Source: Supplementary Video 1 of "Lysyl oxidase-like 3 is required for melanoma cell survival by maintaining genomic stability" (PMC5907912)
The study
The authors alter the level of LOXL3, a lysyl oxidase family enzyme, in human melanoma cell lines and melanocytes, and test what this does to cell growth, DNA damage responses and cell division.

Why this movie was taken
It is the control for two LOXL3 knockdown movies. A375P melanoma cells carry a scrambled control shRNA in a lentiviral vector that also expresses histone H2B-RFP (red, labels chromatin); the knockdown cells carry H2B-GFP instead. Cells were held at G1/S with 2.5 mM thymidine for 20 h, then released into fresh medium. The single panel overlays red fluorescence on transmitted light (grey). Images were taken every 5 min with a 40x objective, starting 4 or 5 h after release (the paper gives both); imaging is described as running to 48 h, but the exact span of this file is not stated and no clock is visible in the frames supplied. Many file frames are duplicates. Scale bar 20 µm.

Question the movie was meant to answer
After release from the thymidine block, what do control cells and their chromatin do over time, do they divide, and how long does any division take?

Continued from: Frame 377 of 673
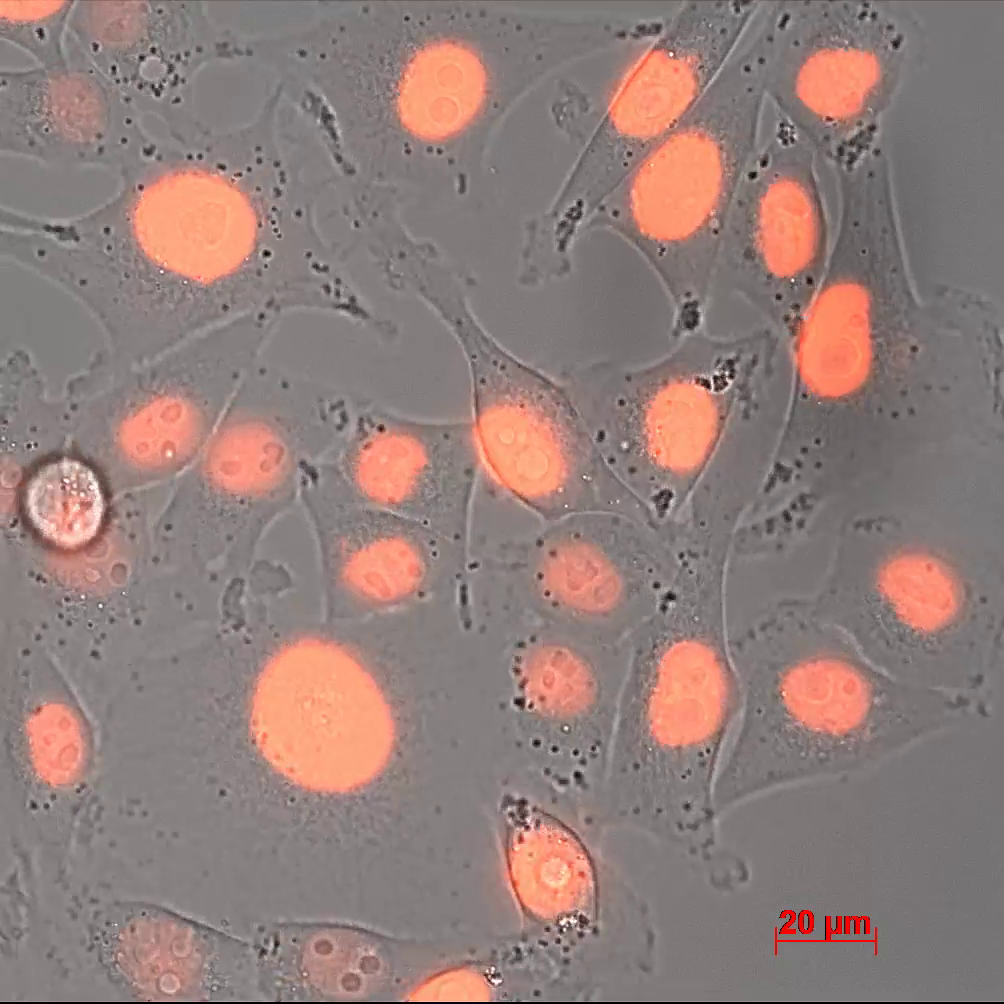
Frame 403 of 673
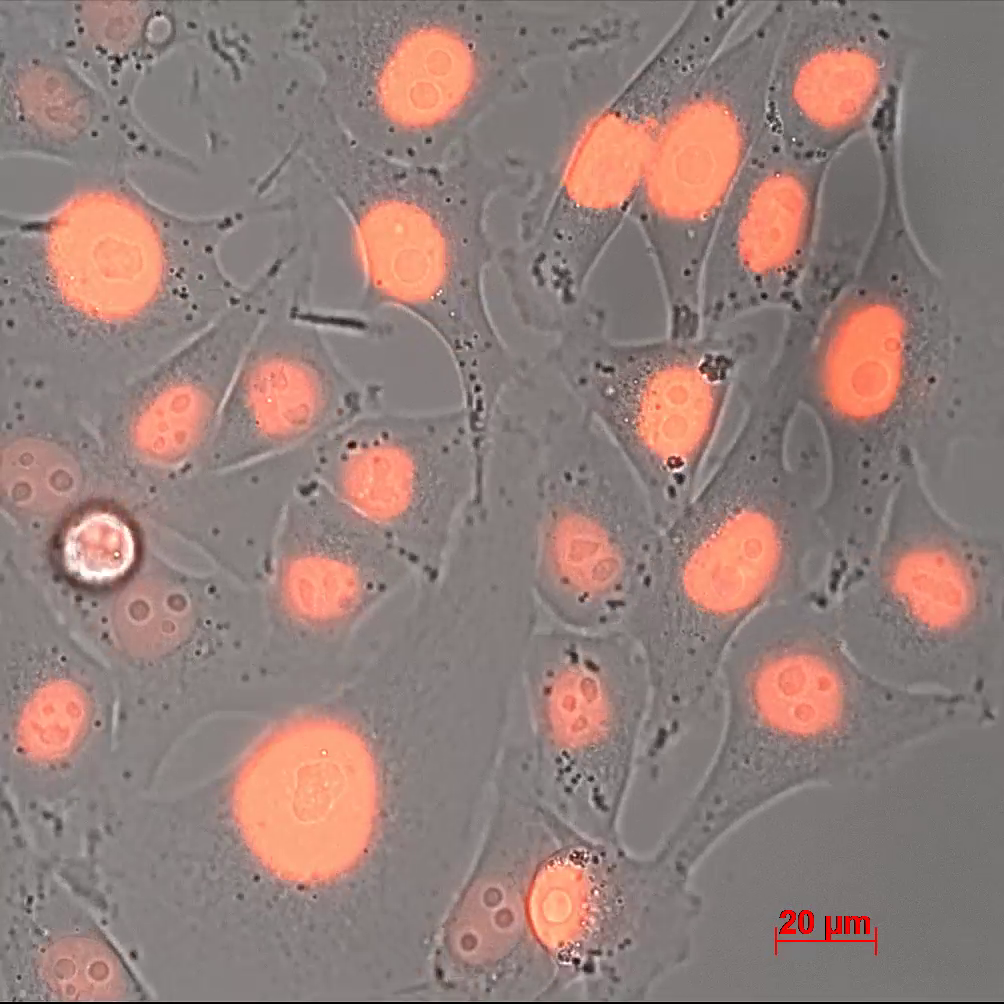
The control cells stay in interphase and now mainly migrate. No cell rounds up, forms a plate or splits over 26 file frames (at most about 130 min), so the lull since 345 continues, as expected if recent daughters are in G1 or S phase.

The bright central cell shows the clearest movement: its nucleus travels about 45 µm up and left, mostly after 386, and it trails a long, thin tail. This suggests a polarized cell pulling its nucleus forward, probably by actomyosin contraction, while its rear adhesions release slowly. Cells near the giant cell also shift position.

Many nuclei show a few rounded nucleoli, compatible with nucleolar fusion, though focus contributes. The giant nucleus stays intact around one large, irregular nucleolus.

The round pale cell passes over a neighbour's nucleus without spreading, so it probably sits on top of the layer, poorly attached. The possible micronucleus was still visible at 386 but is no longer distinct, which leaves mis-segregation unproven.

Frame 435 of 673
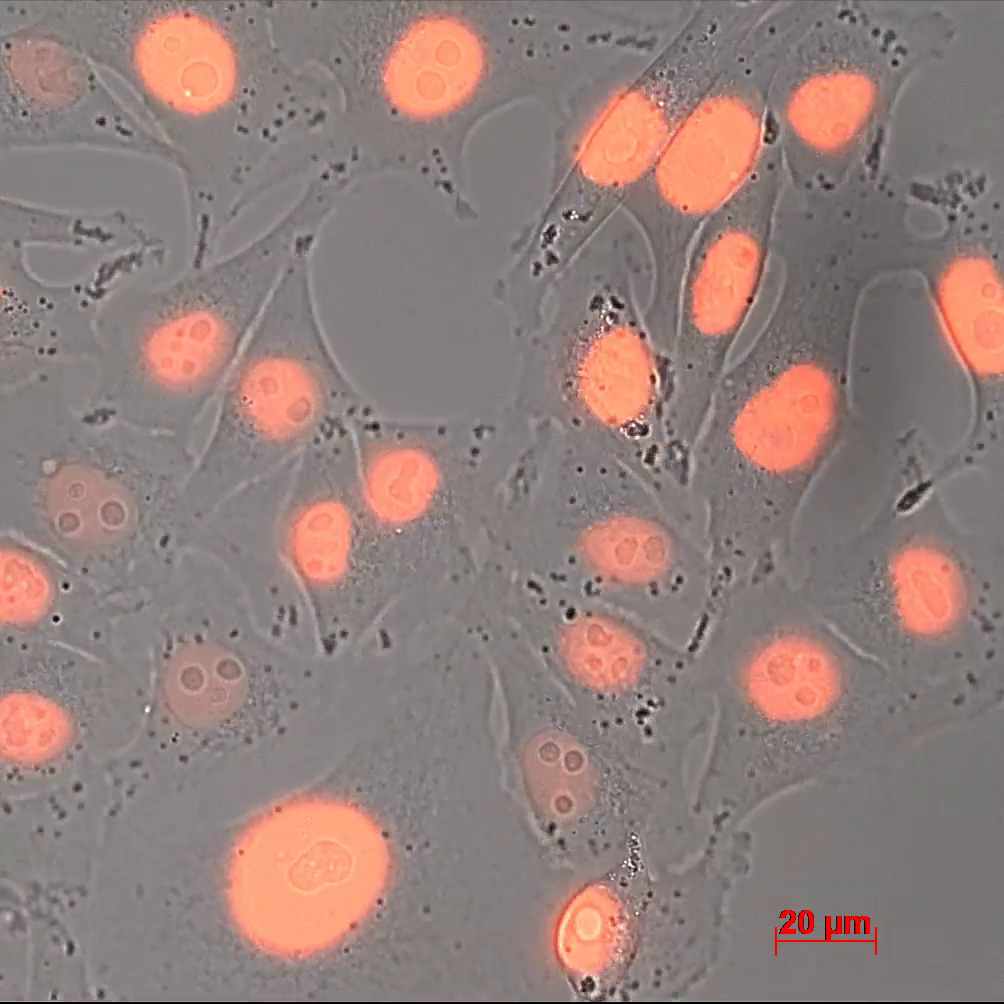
The control cells remain in interphase and keep migrating. No cell forms a plate or splits over these 32 file frames (at most about 160 min), so the lull now spans 90 file frames, or up to 7.5 h at 5 min each. That is consistent with daughters in G1 or S phase.

The round cell flattened within about five file frames and now has an oval, nucleolated nucleus. Rounded ever since its birth at 285, this daughter took about 120 file frames to attach, far longer than its sister, yet was alive throughout.

Movement comes in bursts. The bright migrating cell carries its nucleus about 55 µm farther, mostly before 419, then slows, leaving bare substrate behind. The right-hand cell surges outward later, drawing out a rear tail that shortens by 435. This fits traction at the front, with rear adhesions letting go in steps. The bright upper-left nucleus leaves the field, so its loss is not death.

The giant cell migrates about 15 µm, with its nucleus intact and undivided.

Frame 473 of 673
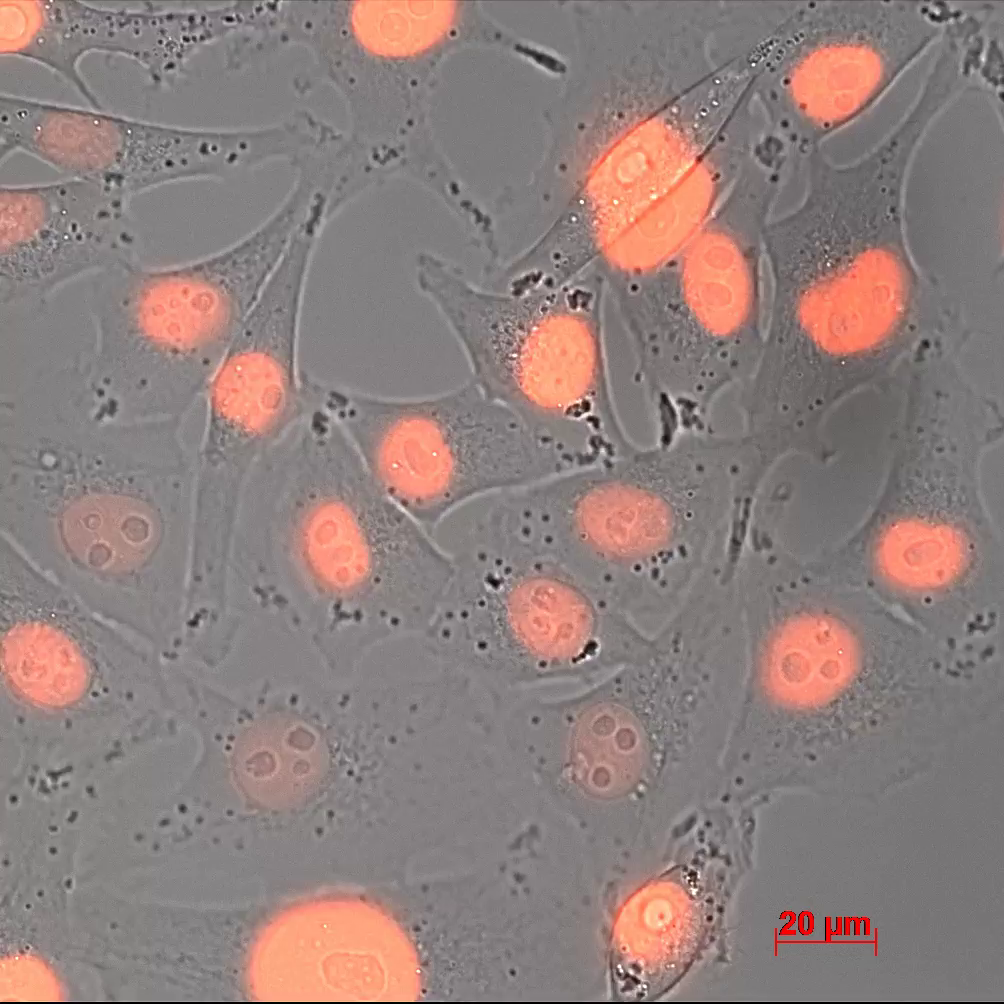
The control cells are still in interphase: no cell forms a plate or splits over 38 file frames (at most about 190 min), so the lull reaches 128 file frames, or up to about 10.7 h. Two weakly labelled nuclei on the left widen by about 2 µm while keeping their nucleoli. Growth through S or G2 could explain this, but so could flattening.

Migration remains the main activity. One of the paired upper-right cells moves away, then reverses after 460 and slides across its neighbour. A sharp cell edge crosses the overlapping nuclei, so this is one cell lying over another rather than fusion or failed cytokinesis. The large nucleus to their right becomes more notched but stays nucleolated; cytoskeletal pressure during movement probably dents it.

The giant cell shifts about 20 µm toward the field edge. Its nucleus, now about 34 µm wide, remains undivided. The bottom cell is narrow and compact but retains its prominent nucleolus, so it is not visibly in mitosis.

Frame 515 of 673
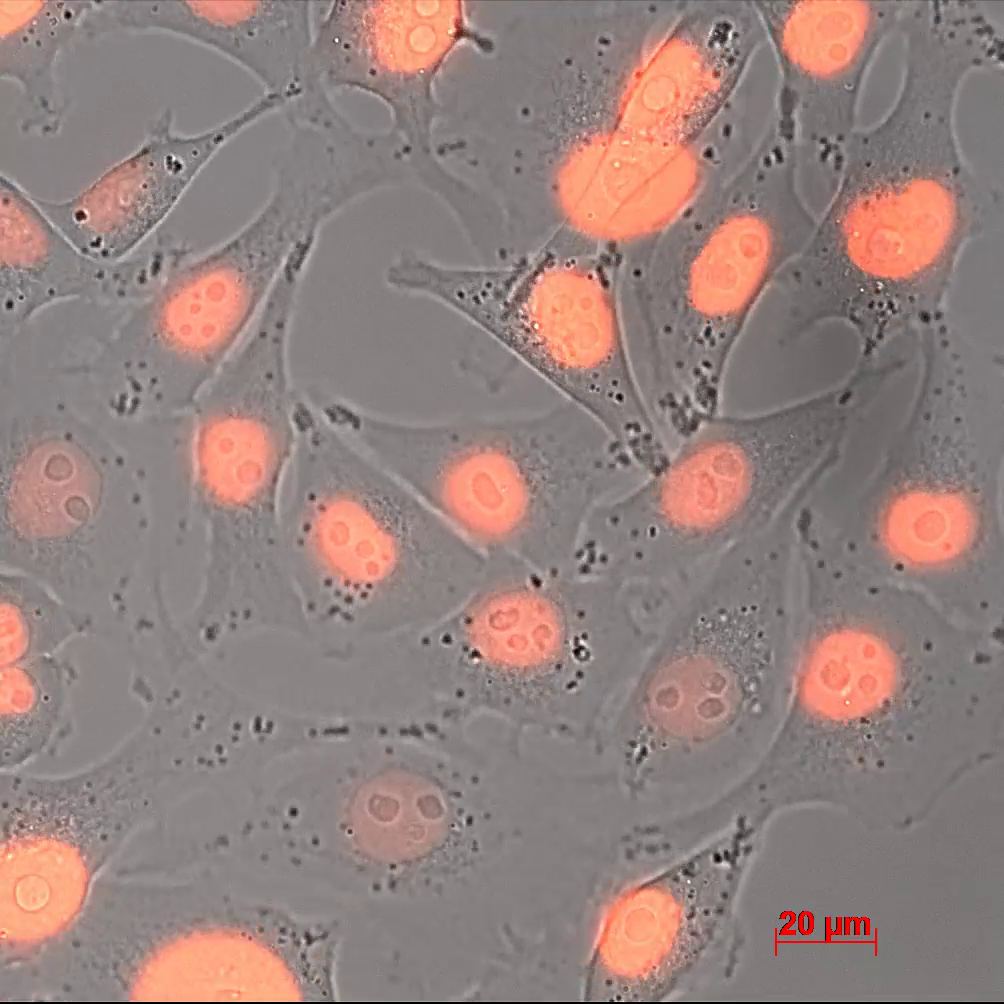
Division resumes in the control cells after a lull from about file frame 345 to 485, up to about 11.5 h at 5 min each. The bright cell at the left edge is still flat with a rounded nucleus at 485, condenses its chromatin by 487, forms a plate at 489 to 493 and is two separate cells by 495. The whole sequence therefore takes about 10 file frames, under about 50 min, and the plate lasts only about 6 file frames, which suggests its checkpoint was satisfied quickly. Its daughters rebuild nuclei by 507 and remain partly rounded at 515, cut off by the field edge. Its nucleus can be followed back to the daughter that re-spread after the lower-left division near 285, so its cycle took about 210 file frames. Only this cell divides, consistent with lost synchrony.

The others stay in interphase and migrate. The smaller upper-right cell slides off its large-nucleated neighbour, reverses and crosses it again, confirming two separate cells and probably reflecting switched polarity. The pale upper-left cell draws in its body and narrows without mitotic chromatin. The giant cell moves about 25 µm farther, its nucleus undivided but now partly out of view.

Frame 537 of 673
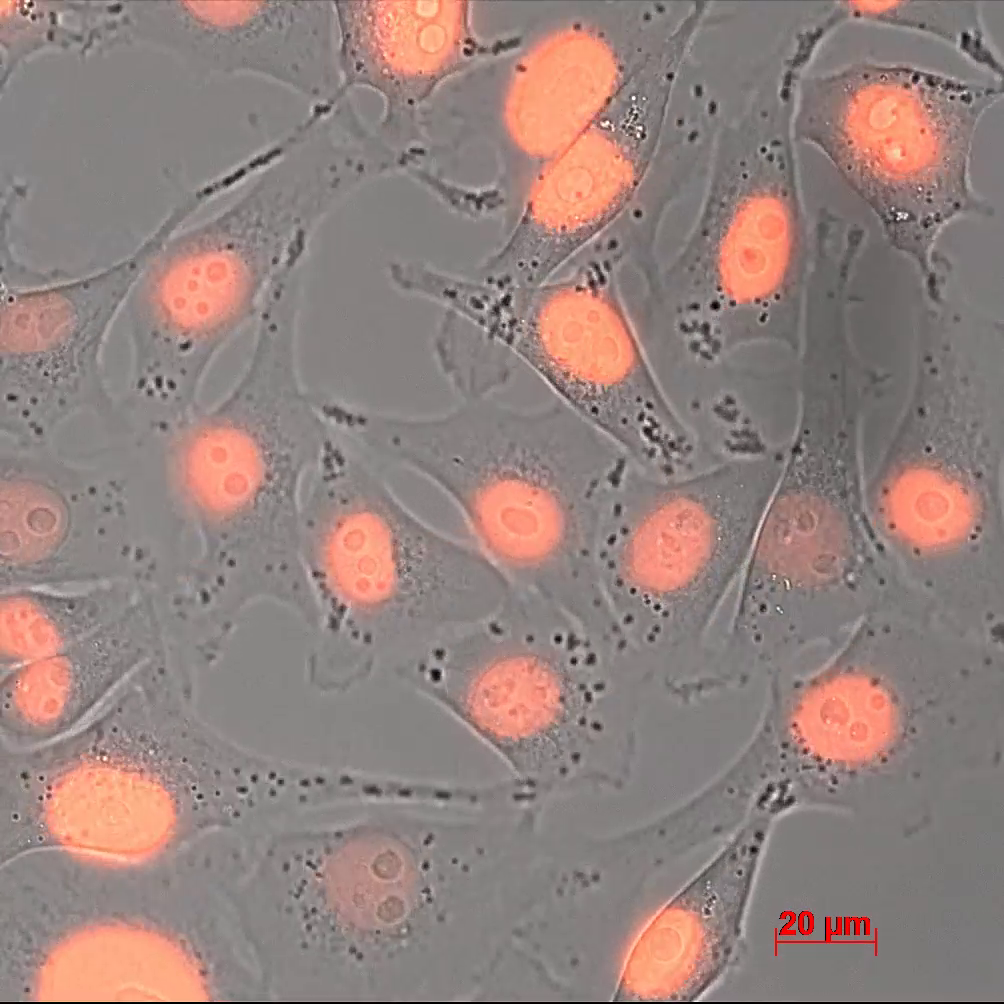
The left-edge daughters complete mitotic exit within 22 file frames (at most about 110 min at 5 min each). Their lobed nuclei become smoother and nucleolated, and the cells flatten with a border between them, which supports a clean split, although final abscission cannot be resolved. No other cell forms a plate or divides, so the resumption is still a single division.

The rest are in interphase and migrating. The weakly labelled right-hand cell carries its nucleus about 39 µm, mostly after 530, into a long process extending through the gap above; protrusion first and nuclear translocation second suggests front traction followed by actomyosin pulling. The pale upper-left cell, narrowed at 515, moves outward, draws out a thin tail and probably re-spreads, so its contraction was locomotion. The overlapping upper-right cells slide past each other until their nuclei lie side by side. The notched nucleus nearby becomes oval as its cell moves, supporting a reversible mechanical dent.

The giant nucleus remains undivided at the field edge.

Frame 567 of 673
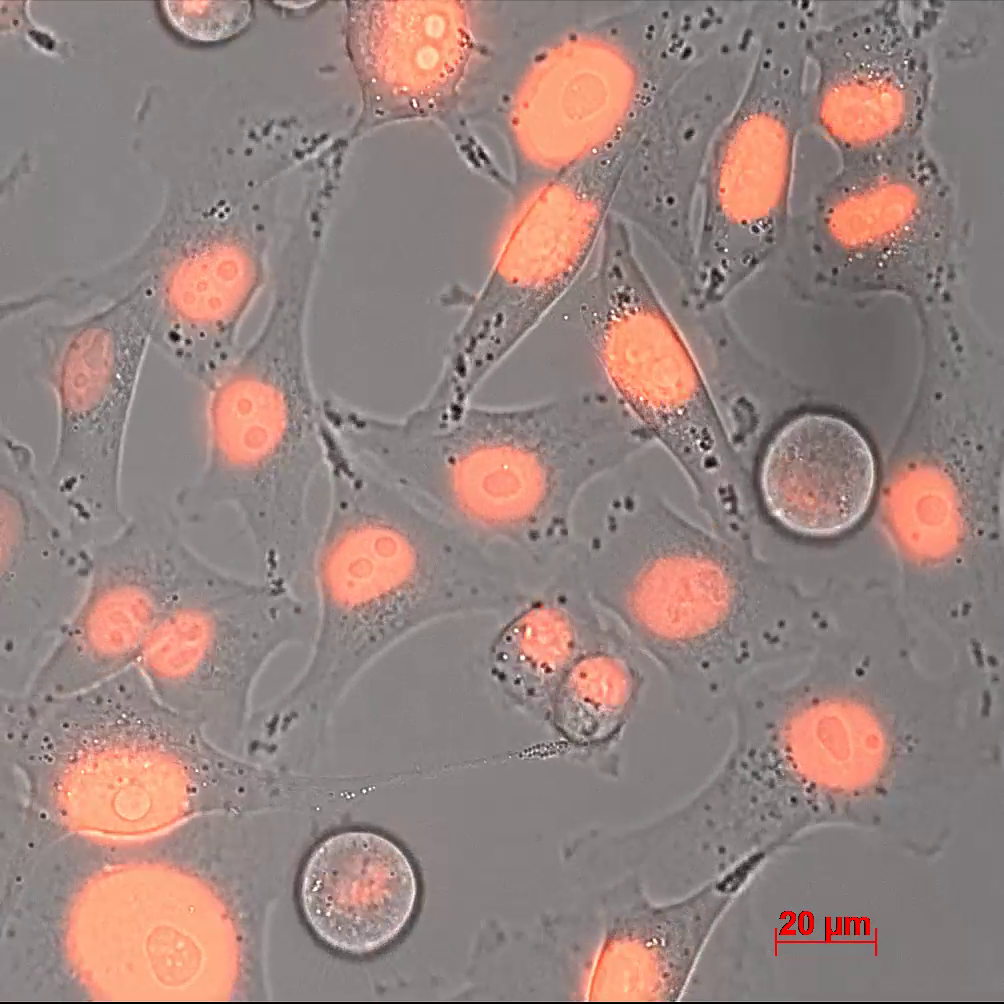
The control cells enter another cluster of divisions, so the left-edge division near file frame 495 looks like its start, not just a stray event.

The upper-right cell, in interphase at 537, aligns its chromosomes by 545 and is two cells by 549, under about 60 min at 5 min each. It is the right-hand sister that stayed flat when its twin divided at 299, so these twins, born together near 71, took about 228 and 477 file frames. In A375 cultures most cycles last 13 to 15 h but some are more than twice as long [PMC8167853]. The central cell goes from a coarse nucleus at 547 through a plate at 552 to two daughters by 557, about 240 file frames after its own birth at 317. A cell at the top edge rounds by 551 and splits only at 567, so its mitosis is slower, though the field edge hides much of its chromatin. The upper-right daughters already re-spread as their chromatin decondenses.

Two pale cells round later, the right-hand one straight after migrating, as its adhesions disassemble. The right-hand one forms an edge-on plate by 559; by 567 its chromatin is blurred, probably by tilt or focus. The lower one still holds clumped chromatin, probably prometaphase. The giant nucleus remains undivided.

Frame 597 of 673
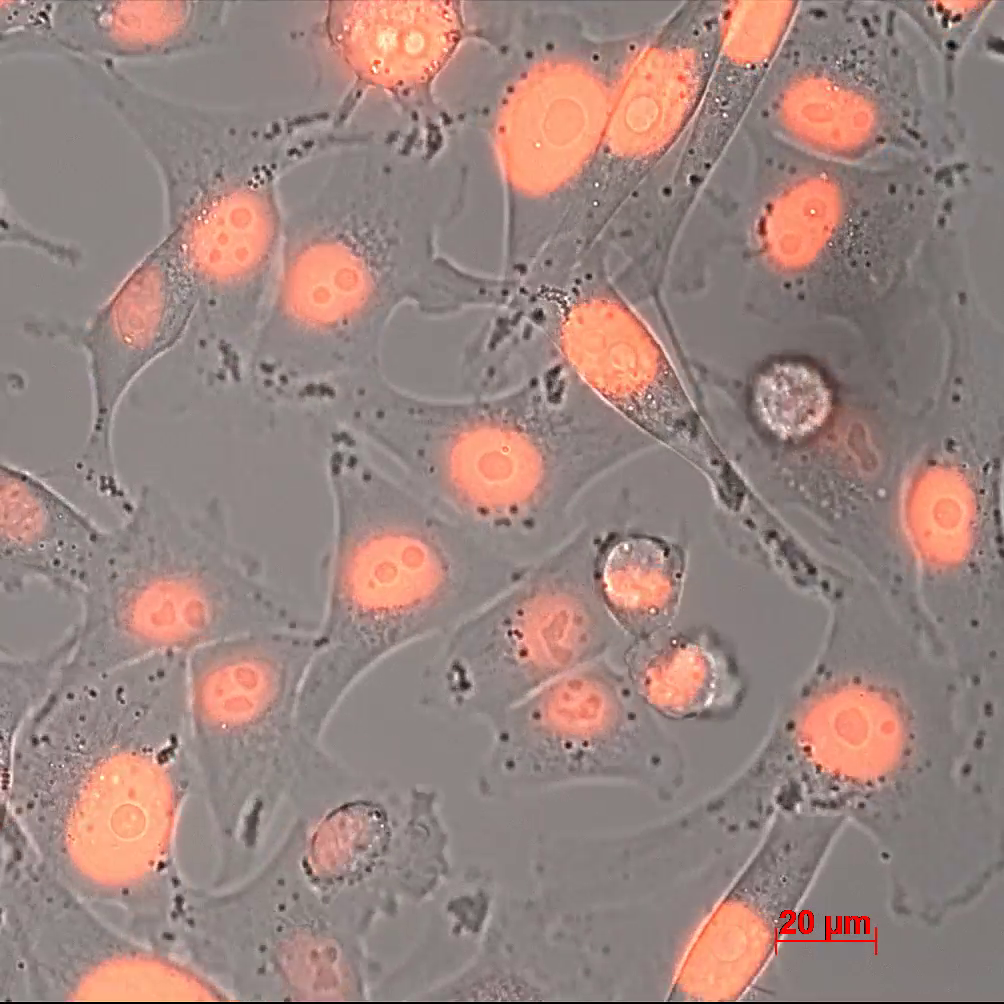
The control cells continue this division cluster, again dividing two ways. The right-hand pale cell is a pair by file frame 569 and the lower one by 573, so its clumped chromatin at 567 was late alignment rather than arrest; each took about 14 file frames from visible condensation to splitting, up to about 75 min at 5 min each. A third cell at the left edge, flat at 577, is round by 579 and furrows at 585, under about 50 min. A fourth, right of centre, is in interphase at 577, has coarse chromatin at 580, a plate from 583 and separated chromatin with a furrow at 593; it is two cells by 595, under about 100 min. It is the sister of the central cell that split at 557, so siblings born at 317 divide about 38 file frames apart.

Recovery is less uniform than division. The earlier central daughters are flat and nucleolated with a border between them, while of the right-hand pair one re-spreads around a faint lobed nucleus and the other stays round, apparently perched above it. Poor attachment may be delaying it; death cannot be judged yet.

The bright uppermost cell rounds on retraction fibres but keeps nucleoli, so mitosis is not established. The giant cell is leaving the field, still with no division seen.

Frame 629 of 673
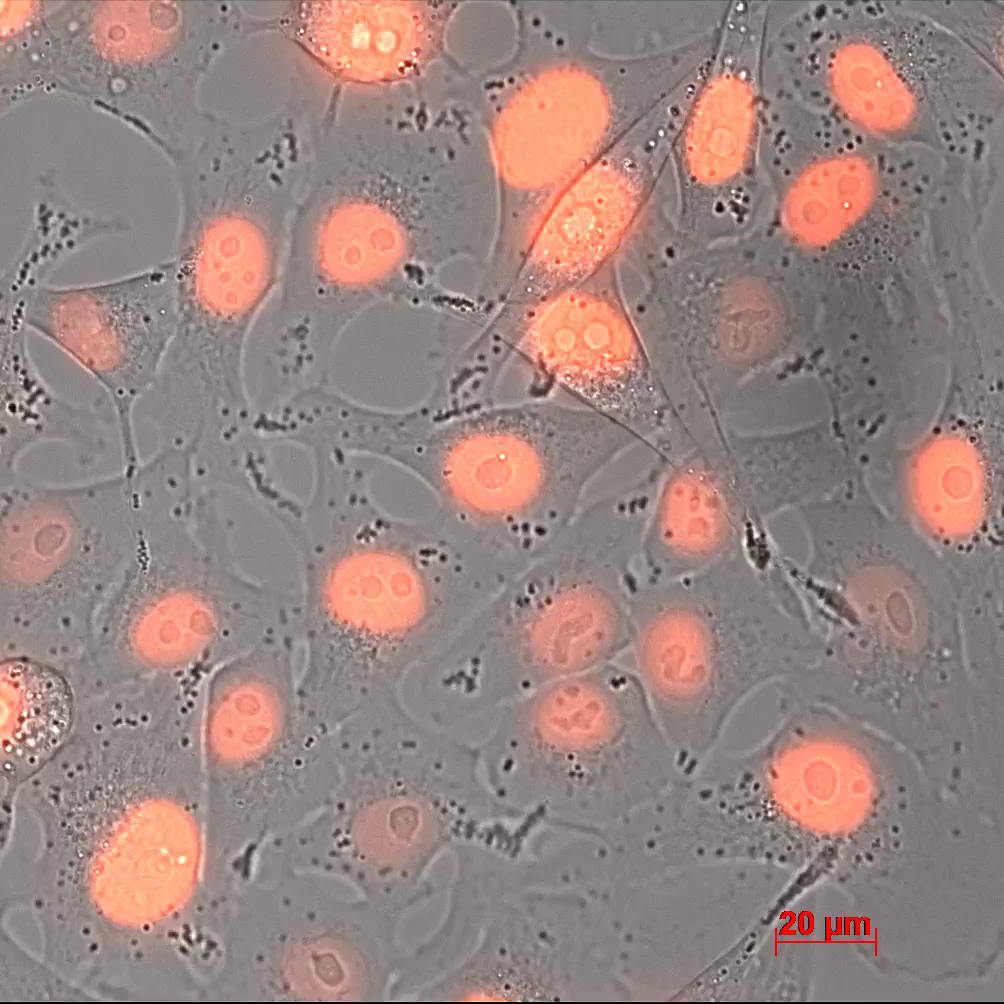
The control cells leave mitosis and rebuild interphase; no new plate or split is visible over these 32 file frames (at most about 160 min at 5 min each). The round, perched daughter of the right-hand pair, still spherical at 601, flattens within two to four file frames, then shows a growing nucleus with branched nucleoli, so it was slow to attach, not dying. The sisters' nuclei end up about 65 µm apart, showing that the two cells moved apart independently. The daughters right of centre spread more gradually, one from 603 and both by 607, and their compact nuclei then enlarge and become nucleolated, as chromatin decondensation and nuclear import would produce. A compact pale cell below also re-spreads. Cells elsewhere keep their usual pace at this point, so the sudden flattening of the perched daughter looks like a real adhesion step, as if it had reached free substrate.

The bright uppermost cell keeps its nucleoli throughout, so its rounding was not mitotic entry. Other cells migrate; the bottom-right one exits, trailing a thin tail. The giant cell has left the field, its fate unknown.

